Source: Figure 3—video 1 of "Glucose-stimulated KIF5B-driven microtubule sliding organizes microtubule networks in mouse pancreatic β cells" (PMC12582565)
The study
The authors ask how the microtubule network of β cells is arranged, and test the part played by the motor kinesin-1 (KIF5B), using the mouse insulinoma line MIN6 and mouse islets.

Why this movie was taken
It tests motor-less KIF5B tail constructs in a photobleaching assay. Live MIN6 cells express mEmerald-tubulin, shown in inverted greyscale (dark = fluorescent tubulin). Three rows: control (no construct); KIFDNwt, a tail with its ATP-independent microtubule-binding domain intact; KIFDNmut, the same tail with point mutations in that domain. The mCherry tag on the constructs is not shown. Left, whole cell; right, enlarged area. Two regions are bleached, leaving an unbleached 'fluorescent belt' between them; cyan lines mark the bleach edges. Spinning disk confocal maximum projections of the ventral layer, 10 s apart according to the methods, from a pre-bleach view to 4:50 (min:s) post-bleach. Scale bar 5 µm, drawn on the enlarged side.

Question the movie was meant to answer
After bleaching, do fluorescent microtubules from the belt change position relative to the bleach edges, and does this differ among the three conditions?

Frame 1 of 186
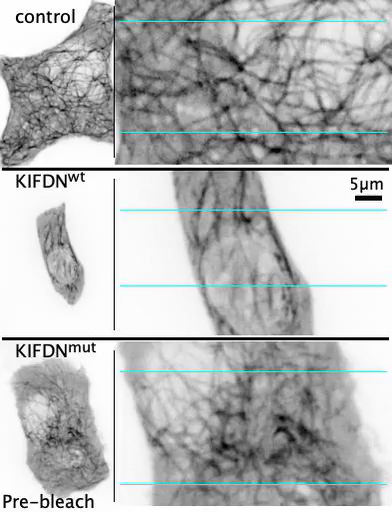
In these β cells, microtubules are long-lived tracks for insulin granules, and other work shows that many arise from the Golgi rather than radiating from one centrosome. Kinesin-1 walks toward microtubule plus ends, usually carrying cargo, but its heavy-chain tail also has an ATP-independent microtubule-binding site. A motor gripping one microtubule by its tail while stepping along another could slide the two apart. The motor-less tails test this: KIFDNwt can still hold microtubules but cannot walk, so it should compete with endogenous KIF5B, whereas KIFDNmut should hold them poorly. Bleaching will mark existing polymer, so bright segments leaving the belt would suggest transport, although growth from unbleached tubulin must be distinguished.

All three cells are still unbleached, with mEmerald-tubulin labelling polymer on both sides of the future bleach edges over a haze of probably soluble tubulin. The control cell holds an interlaced, non-radial mesh reaching its edges. The KIFDNwt cell, narrow and smaller, has fewer, thicker strands running mostly along its long axis and margin, perhaps bundled by the tail, though its shape could also align them. The KIFDNmut cell keeps a mesh, with dense, curved tangles inside and a sparser periphery. Motion cannot yet be judged.

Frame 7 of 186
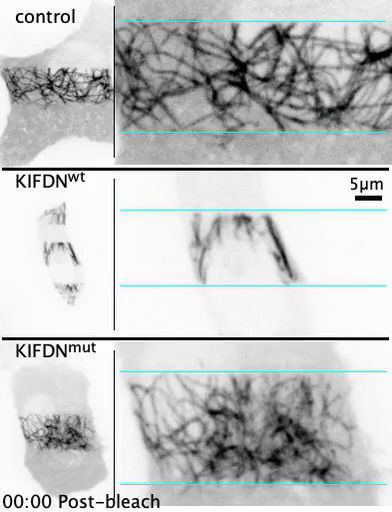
Bleaching has now divided each network into optically marked and dark polymer. Microtubules outside the belts have probably not been lost: photobleaching silences mEmerald, and the lattice should persist unseen. Inside the belts, landmarks such as the control's dense node with its diagonal bundle, and the KIFDNwt cell's marginal bundles, survive and can serve as tracers. The fine strands that crossed the middle of the KIFDNwt belt are no longer visible, so in that cell only thick bundles can be followed.

A smooth haze fills the bleached zones, supporting a diffusing soluble pool that mixes across the bleach edges. In the small KIFDNwt cell it falls to roughly a sixth or less of its pre-bleach level, probably because bleaching consumed much of its free tubulin; new growth there should be dim. That cell also keeps fluorescent microtubules at both tips.

Nearly all bright polymer starts within the edges. A few faint strands already lie just beyond the control's lower edge, incompletely bleached or displaced during bleaching. Distances here follow the drawn 5 µm bar, but a companion movie shows this control cell at the same magnification with a 2 µm bar, and thin strands would be about 0.6 µm wide by the drawn one, so true distances are probably about 2.5-fold smaller.

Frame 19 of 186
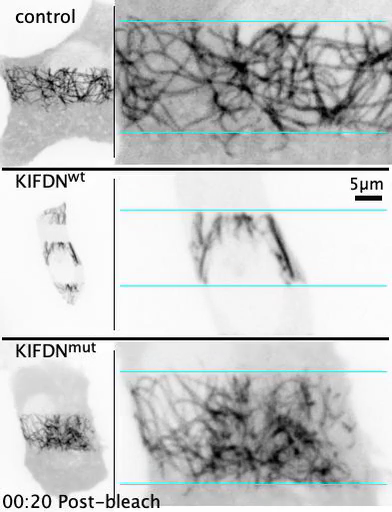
In the control cell, the network is already rearranging within 20 s, and some of its polymer is probably being moved lengthwise. The diagonal bundle below the dense node, continuous at bleaching, now has a thinner stretch near the node and a thick segment reaching the lower edge, beside a newly visible curved strand about 3 µm outside. The strands already beyond that edge have also changed shape and reach farther. Motor-driven sliding fits this, and the curvature suggests buckling under force. Still, 3 µm in 10–20 s is also within reach of plus-end growth using unbleached tubulin from the belt, so this strand alone does not decide it.

The KIFDNmut mesh is also shifting: short segments appear at its sparse side, and a few tips poke just past the lower edge. The KIFDNwt bundles keep nearly the same positions and ends, as expected if the tail blocks sliding, though bundling or their tight fit along the margin could also hold them.

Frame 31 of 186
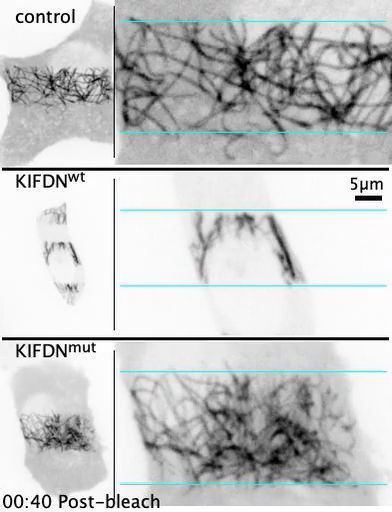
The control network keeps remodelling from within, but polymer is not streaming steadily out of the belt. The dense node itself stays put as two foci about 3.5 µm apart, the same spacing as just after bleaching, so whatever holds it resists the forces acting on its strands. The thick, kinked segment beside it breaks up into thinner strands over 20 s. Microtubules being pulled or pushed past one another would do this; disassembly or movement out of the ventral layer could also remove part of that segment.

The two curved strands beyond the lower edge gain little distance, while the one fed by the diagonal bundle bends into a tighter hook. A microtubule pushed from behind with its front held would buckle this way, but growth against an obstacle would too, so their origin stays open.

In the KIFDNmut cell, the mesh also reshapes: fine tips now cross the upper edge, and longer curved filaments occupy the sparse side. The KIFDNwt bundles still barely move, their ends stopping at the bleach edges, which makes the contrast more persistent, though bundling and confinement remain possible causes.

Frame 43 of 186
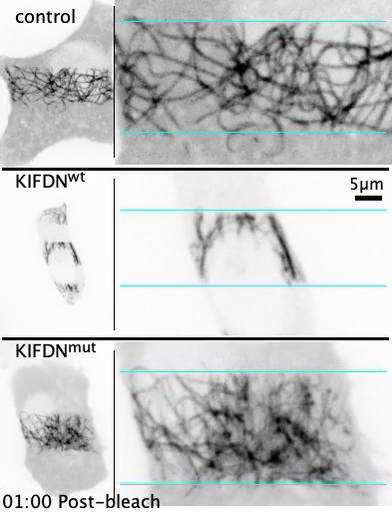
The control microtubules keep bending and rearranging, while net export from the belt stays small. The two foci of the node keep their places as open loops form beneath them, and the lower belt to one side of the loops thins out. Below the node, strands at the edge now form S-shaped bows and a broad arc, while the hooks outside advance little. Growth adds subunits only at a microtubule's ends, so bends along already marked polymer need force on the lattice. Sliding motors could supply it, as could growth against an obstacle. Two faint pieces outside the belt look detached at 1:00, a tiny fragment between the hooks and a strand 2-4 µm out on the far side of them. Either would favour transport, but could join a strand out of focus.

The KIFDNmut tangle also loosens, with a loop now reaching the upper edge and fine strands entering its sparse lower corner; tips that crossed the upper edge earlier are less evident, so movement is not simply outward.

The KIFDNwt bundles hold their arrangement. A faint marginal tip nudges past the upper edge, but the whole bundle pattern has shifted about 0.5 µm the same way, so this is better explained by the cell drifting than by growth.

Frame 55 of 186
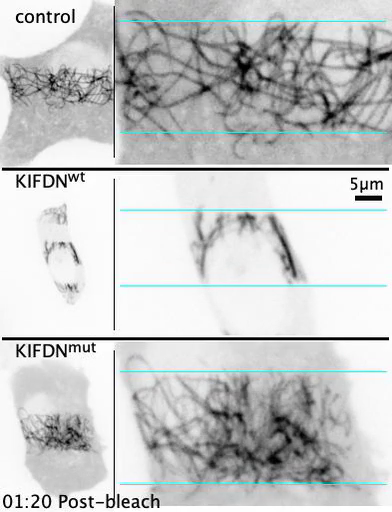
Marked microtubules are now being pushed past the bleach edges as loops, stronger evidence for lattice movement than a lone advancing tip. In the KIFDNmut cell, the marginal loop that was just over the upper edge bulges to about 3 µm beyond it in 20 s, with both limbs still running back into the belt. In the control, an arc and a narrow hairpin also cross the upper edge. Adding subunits at a tip would not carry an existing bend outward; sliding could, although growth against an obstacle could still supply the push.

Movement is not only outward. One control hook curls tighter, then its outer part disappears, leaving a short kinked strand near the edge, through pulling back, depolymerization or leaving focus. The tiny fragment between the hooks is not seen again, but the other detached strand persists, and its outer end lies nearly 5 µm out by 1:20. It may be transported polymer, or unbleached tubulin added to a dark microtubule.

The KIFDNwt bundles still hold their arrangement, shifting together by less than 1 µm. KIFDNmut's resemblance to control points to microtubule binding by the tail as what matters, within the limits of single cells.

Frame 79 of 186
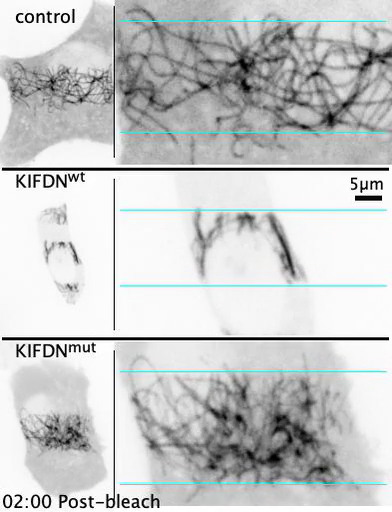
In the control cell, force keeps acting along marked microtubules. A thick oblique bundle that had run fairly straight away from the network below the node kinks sharply near its far end in the last 10-20 s. Motor sliding against crosslinks would buckle lattice this way. The node's two foci do not move apart; the strands linking and surrounding them rearrange while their spacing stays about 3.5-4 µm. Export remains modest and reversible: the upper arc dips back to the edge and then re-emerges.

The detached strand beyond the lower edge has now lasted over six time points, running from about 1.5 µm outside to the limit of the enlarged view. It may have been transported, but unbleached tubulin added to a dark microtubule would also look detached, and its belt-side end lies closer to the edge than at 1:20.

The KIFDNmut loop is also reversible, sinking from about 3 to 2 µm beyond the edge by 1:50 and rising again by 2:00, while fine tips project past the same edge, perhaps partly by growth. KIFDNwt bundles still keep their arrangement after two minutes, apart from the slow common drift, consistent with blocked sliding or with passive bundling.

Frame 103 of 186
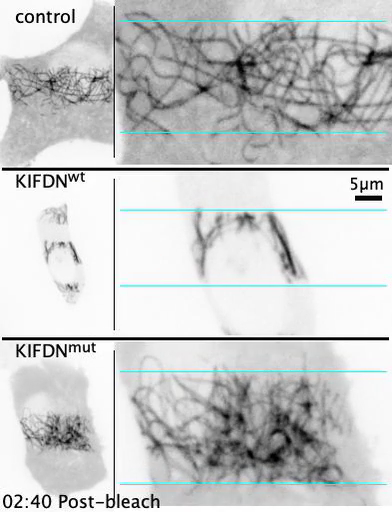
In the control cell, forces on the lattice act in both directions without adding to export. Beneath the node a marked strand tightens into a small ring by 2:20 and has opened wide again by 2:40, while the kinked bundle relaxes into a smooth curve. Such quick reversal fits alternating pushing and release, by motors or by elastic recoil, better than steady tip growth.

The detached strand beyond the lower edge fades over most of its length between 2:20 and 2:30, leaving a short outer piece near the limit of the enlarged view. Its belt-side part could have shrunk, been pulled outward or left the ventral layer. Because the outer piece stays at about the same distance, the change does not by itself show transport, and gives no reliable speed. The outer hook persists to about 5 µm, yet a neighbouring strand retreats to the edge.

The KIFDNmut loop stands up as a tall, narrow hairpin, 3.5 µm or more beyond the edge at 2:10, then settles back to about 3 µm and broadens. KIFDNwt bundles keep their arrangement, so their stability spans the same period in which control microtubules coil and uncoil.

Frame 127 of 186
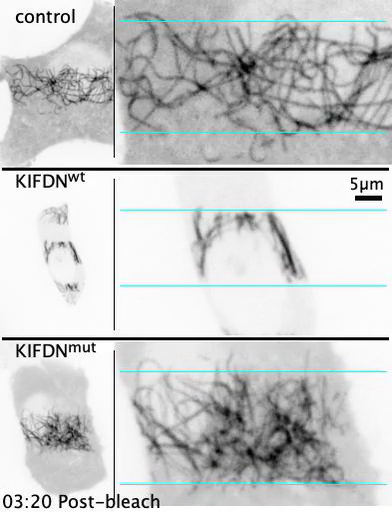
In the control cell, bending continues beyond the lower edge with little net export. The detached strand, now J-shaped, shows a long belt-side limb again at 2:50; by 3:20 little remains visible but its bent end, 4.5-5.5 µm out. The bend keeps nearly the same distance while the limb comes and goes, so part of the strand moving in and out of the ventral layer explains this better than lengthwise shuttling, and its return argues against simple shrinkage. The nearby hook coils into a nearly closed ring by 3:00-3:10, then reopens by 3:20 without reaching much farther; coiling of marked polymer needs force on the lattice.

Inside the belt, the node keeps its upper focus while the lower one draws out into a trailing strand.

In the KIFDNmut cell, a strand that had barely crossed the upper edge reaches roughly 3 µm beyond it between 3:00 and 3:10, fast enough that sliding is plausible although growth remains possible, while the marginal loop sinks from 3 to about 2 µm. KIFDNwt bundles keep their arrangement, again consistent with blocked sliding or passive bundling.

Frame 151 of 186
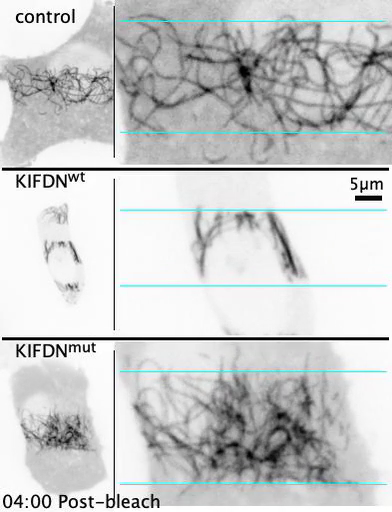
Forces on the control network are now gathering microtubules into thicker bundles rather than exporting them. Within the belt, the small coils beside the node give way to a clear gap by 3:50, bordered by a thickened bundle, while the kinked strands near the lower edge smooth into a broad scoop. Whole marked segments shifting sideways cannot be tip growth alone; sliding plus crosslinking would do this, though movement in depth could contribute. The upper loops bulge over the edge at 3:30-3:40, then partly draw back.

Outside the lower edge, the bent end of the detached strand stays about 4-5 µm out, its limb only faintly visible, and the hook's bend remains at 5 µm or more while the strand above it coils and uncoils.

In the KIFDNmut cell, the strand past the upper edge reaches just over 4 µm and buckles into an S by 3:40-3:50, then partly straightens. Such bending requires force on polymer already outside the belt, either pushing from the belt or growth against an obstacle. Its marginal loop stays about 2-2.5 µm out. KIFDNwt bundles keep their arrangement at four minutes, so the contrast holds, with its bundling and confinement caveats.

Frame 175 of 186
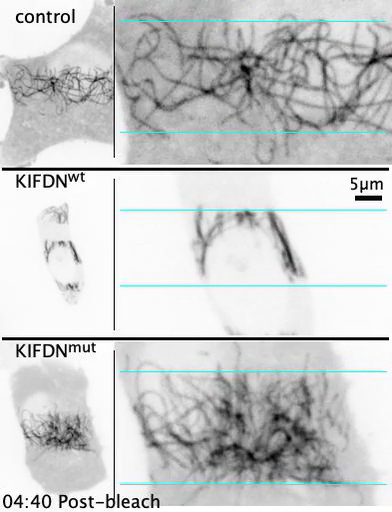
In the control cell, bundling reverses while net export stays small. The scoop near the lower edge loosens into thinner strands, and a hook curls below the node at 4:30 before fine strands fan toward the edge by 4:40. Bundles that form and come apart within a minute suggest transient crosslinks under changing motor forces, though microtubules moving in depth could add to this.

Outside the lower edge, the hook now reads as a long U because its second limb sharpens, then twists at 4:30. Its bend already lay 5 µm or more out at 4:00 and holds that reach, so the U is a change of shape or focus rather than new export. The neighbouring detached strand shows its belt-side limb again at 4:20-4:30 and loses it by 4:40, while its bent end stays about 5 µm out, which again favours changing focus over shuttling.

In the KIFDNmut cell, the strand past the upper edge holds at about 4 µm, and the marginal loop gradually flattens toward the edge. The KIFDNwt bundles keep their arrangement, by blocked sliding or bundling.

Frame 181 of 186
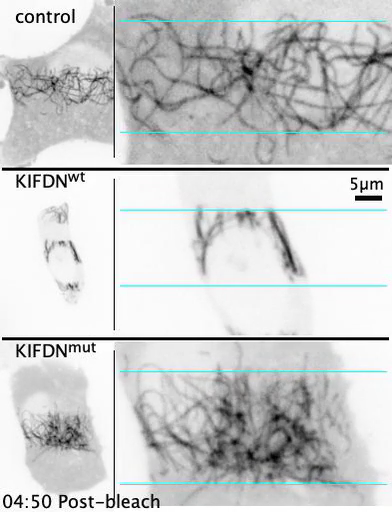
Force on the control microtubules continues to the last time point, but it mostly reshapes the network near the node. In this final 10 s the arc below the node lengthens toward the lower edge, beside an oblique strand that was already there. Outside that edge, the U-shaped hook and the short curved piece stay about 5 µm out, so neither shows further export. Successive control patterns have also grown more alike since bleaching, so remodelling is probably slowing.

The KIFDNmut network still rearranges: a thick curved bundle looks patchier, and its marginal loop has sunk close to the edge, while the strand about 4 µm beyond it does not advance.

Over nearly five minutes, and after allowing for drift, the belt pattern keeps a correlation of about 0.9 with its start in KIFDNwt, 0.6 in KIFDNmut and 0.3 in control. KIFDNwt bundles shift together by about 1 µm, as a moving cell would carry them. That order fits kinesin-1 sliding microtubules, with the intact tail occupying their binding sites, and KIFDNmut falling between. One cell per condition cannot exclude tail-induced bundling, the KIFDNwt cell's narrow shape, or its dim soluble pool hiding growth.

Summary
In β cells, kinesin-1 can hold one microtubule by its tail while walking on another, a proposed way to slide and bend the network. Bleaching left a marked belt of tubulin in each cell. In the control, this polymer rearranged within 20 s. Strands bowed into hooks by 0:40, loops crossed the upper edge by 1:20, and an oblique bundle had kinked by 2:00. Coils and thick bundles formed and dissolved between about 2:10 and 4:40. One hook reached about 5 µm outside the belt and held there, coiling and uncoiling, but most polymer stayed within the edges, so force mainly reshaped the network rather than exporting it. The KIFDNmut mesh behaved similarly but less strongly: a marginal loop reached about 3 µm past the edge by 1:20 and later sank back, and a strand reached 4 µm and buckled by 3:40. The KIFDNwt bundles kept their arrangement throughout, apart from a common drift of about 1 µm. This fits an intact tail competing with endogenous KIF5B for microtubule sites. Distances follow the drawn 5 µm bar; a companion movie gives the same control panel a 2 µm bar, so they are probably about 2.5-fold too large.

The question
Partly answered. Marked microtubules change position relative to the edges in control and KIFDNmut, but hardly at all in KIFDNwt once drift is removed: the final belt pattern correlates with its start at about 0.3 in control, 0.6 in KIFDNmut and 0.9 in KIFDNwt. Compare frames 31, 79, 127 and 181: control hooks and KIFDNmut loops cross the edges and change shape, while the KIFDNwt bundles stay matched. The cause is less clear: advancing tips may be growth, while displaced bends favour movement of lattice, although a push from growth elsewhere could contribute. In the same paper's companion movie, belts in two KIF5B-depleted cells also change less than in their control, which supports a motor-dependent part. There is one cell per condition, and the KIFDNwt cell is small, narrow, bundled before bleaching and poor in soluble fluorescent tubulin, with only thick bundles visible. Blocked sliding therefore cannot be separated from bundling or confinement.

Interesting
1. The control's dense node persists for 4:50 as two foci with nearly constant spacing while strands around it move. It could be a Golgi-linked nucleation site or a crosslinked crossing point. I am confident that it persists, not of its identity. Imaging Golgi and EB3 markers, to see whether plus ends emerge there, would test this.

2. Control and KIFDNmut motion reverses: rings open again, arcs dip and re-emerge, and the KIFDNmut loop rises and sinks. Opposing motors or elastic recoil could limit net export. Confidence is moderate. A detached control strand also comes and goes, but its bent end stays put, so changing focus explains it better than shuttling. Fast volumetric imaging with sparse photoactivated tubulin, with and without dynein inhibition, would test this.

3. KIFDNwt bundles neither rearrange nor visibly shorten, and no clear new strands fill the bleached zones. The tail may stabilize as well as bundle microtubules, but dim tubulin could hide growth. Confidence is low. EB3 tracking, nocodazole resistance and electron microscopy in cells matched for shape and expression would test this.

